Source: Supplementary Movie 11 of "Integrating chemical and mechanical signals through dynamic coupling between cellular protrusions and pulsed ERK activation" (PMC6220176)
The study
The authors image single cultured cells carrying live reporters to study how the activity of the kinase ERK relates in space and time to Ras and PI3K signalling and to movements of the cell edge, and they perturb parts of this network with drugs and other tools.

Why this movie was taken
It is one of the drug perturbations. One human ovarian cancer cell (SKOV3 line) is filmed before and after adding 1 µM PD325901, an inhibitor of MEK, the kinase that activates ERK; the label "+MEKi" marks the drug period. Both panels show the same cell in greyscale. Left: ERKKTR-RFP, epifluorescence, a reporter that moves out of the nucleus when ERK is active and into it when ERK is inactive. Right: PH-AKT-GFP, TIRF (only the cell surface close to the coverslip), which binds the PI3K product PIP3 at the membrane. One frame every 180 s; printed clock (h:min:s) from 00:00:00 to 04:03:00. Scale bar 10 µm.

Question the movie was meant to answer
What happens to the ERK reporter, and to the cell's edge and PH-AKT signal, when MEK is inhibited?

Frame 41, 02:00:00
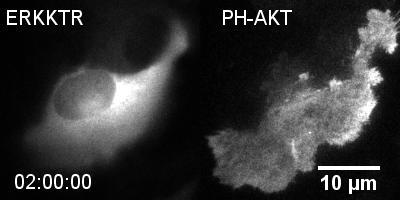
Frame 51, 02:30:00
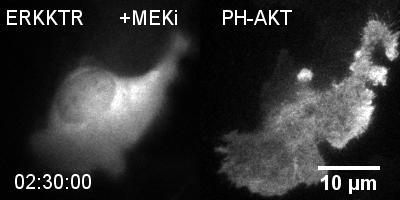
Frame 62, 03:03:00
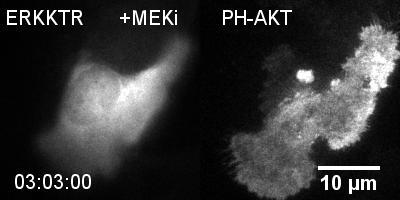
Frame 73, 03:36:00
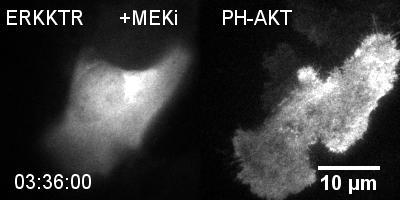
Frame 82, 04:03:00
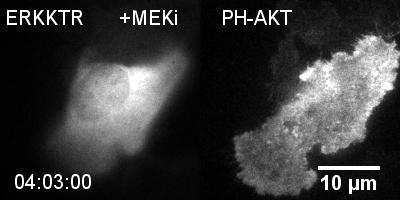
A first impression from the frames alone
With ERK output off, the cell rebuilds a failing neck and fuses separate lobes into one PIP3-rich sheet. Seen: by 02:30 KTR fills the nucleus and the extension is a thin neck beside an open gap. By 03:03 the neck is a broad, PH-AKT-bright sheet. By 04:03 the side toward the extension is one continuous slab, and the footprint has shifted that way. Before the drug the same extension had been thinning for over an hour. Known: ERK can feed back negatively on receptors and Ras, and SKOV3 carries mutant PIK3CA. Inference: loss of ERK feedback may release Ras/PI3K locally, or the cell may have repolarised spontaneously with mutant PI3K keeping PIP3 available. The surprise is a gain of organised protrusion after the inhibitor, not mere persistence. There is one cell and no vehicle control.

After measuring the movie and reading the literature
One cell's neck widens after MEK inhibitor
In the one cell filmed with a drug that shuts off ERK signalling, a thin neck re-widened into a broad PIP3-bright sheet, but the cell had begun to shift that way 30-66 minutes before the drug, and with no vehicle control the film cannot say whether the drug helped.

First, the limit: this is one cell, one neck and one widening event, with no vehicle control. The test that would settle the cause cannot be run from these films.

The late change is real. After the drug label at 02:15, the ERK reporter ratio falls within about 20 min. The neck between cell body and upper-right extension stays narrow, about 2.3 µm, until about 02:42, then opens to about 6.7 µm by 03:09, in 3 of 3 thresholds. A bright lobe on the outer flank grows, meets the tip lobe, and the gap closes; the upper concave margin fills later. There is no frame jump or drift at the drug.

The 'failing cell rescued' story is weaker. The extension's area turned from shrinking to growing about 66 min before the label, the bridging lobe was visible from about 01:18-01:45, and about 60% of the rear retraction was complete at drug addition. At time zero the extension was already broad and bright; area and mean brightness mostly return to that state, although the neck ends wider. Over the whole footprint, newly covered area did not rise and lost area fell.

Several measures go the other way. Area and bright area accelerate 18-27 min after the label, the upper neck margin stops retracting at about the label and then advances, one of two outer-edge stretches speeds up, and local gain rises modestly. Before the drug the neck itself did not widen. In drug-free cells, 0 of 3 repaired a neck; 2 of 3 (Movies 9 and 3) opened a PIP3-rich front or side or partly filled a notch, and Movie 1 kept its gap. They show that fronts open without the drug, not that necks close.

The paper uses this movie to show that protrusions continue. Its figures report unchanged protrusion frequency and unchanged phospho-AKT in SKOV3 at this dose, against a general release of PI3K; a local release would not show. The authors mention feedback relief in the review file and leave slower ERK effects on motility open. MEK inhibition slows both protrusion and retraction in Cos7 and leaves AKT-driven motility in some breast cancer lines.

My reading is spontaneous repolarisation on an ERK-independent front, about 60%; local feedback release 20%, slower retraction letting lobes merge 15%, imaging 5%. What is seen is the shape change and its timing; the cause is untested. What is left as new is a description of one cell.

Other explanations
1. Release of ERK negative feedback raises Ras/PI3K output locally, about 20%. For: timing of acceleration and margin reversal; ext PH rises; SKOV3 is HER2-amplified and PIK3CA-mutant (general knowledge); the authors mention ERK-to-Ras feedback relief when discussing Mendoza 2011. Against: pAKT unchanged in this line and dose (a blot could miss a local change), pre-drug onset, rear PH flat, whole-cell PH only back to its frame-1 value. Tests needed: Ras reporter, membrane marker, PI3K-alpha inhibitor after MEKi; none available.
2. Reduced retraction with ERK/RSK off lets lobes persist and merge, about 15%. For: whole-footprint loss falls while gain is flat; MEK inhibition about halves retraction velocity in Cos7 (PMC6635457). Against: it halves protrusion velocity too, while local gain here rose; local loss fell mainly before the drug; the rear moved in quickly just after the label.
3. Imaging or display, or a flatter cell entering the TIRF field, about 5%. Against: no jump, stable background, the outline itself changes. A share of the brightness cannot be excluded.

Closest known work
Nearest: PMC6220176 (source, opened), same cell and movie; reports continued protrusion and unchanged frequency under MEKi. Left as new: only the description that in this 1 cell lobes merged and the neck widened. PMC6635457 (opened): MEK inhibition lowers both protrusion and retraction velocity about 50% in Cos7; same perturbation class and edge readout, other cell type, opposite expectation for protrusion. PMC5325378 (passages opened): MEK inhibition activates PI3K-AKT and sustains motility in some MDA-MB-231 derivatives; no PIP3 imaging. PMC5579385 (queried, no passage returned; abstract only): MEK inhibitors raise AKT in HER2-positive breast lines through loss of ERK feedback on HER2; no edge imaging. PMC6413885 and PMC3914813 (search openings only): excitable waves organise protrusions; transient lamellipodia appear and retract. Mendoza 2011 known only through the peer review file.

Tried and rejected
Slice-minimum width mixed the neck with a notch near the rear lobe; replaced by the bottleneck width. Main-movie solidity is confounded by satellite lobes and the scale bar, so it was not compared with Movie 3. Brightness relative to the cell middle gave no clear trend, which speaks against a relative PIP3 rise. Connected bright-lobe area breaks when components merge. Movie 8 solidity unreliable (mask leaks). The Movie 3 concavity measure and local saturation in the main movie failed when the script stopped; concavity was then judged by eye. The KTR ratio uses hand-placed interpolated points, so its pre-drug rise is a proxy. A matched one-hour comparison of main and control movies could not be added, as no tool calls were left.

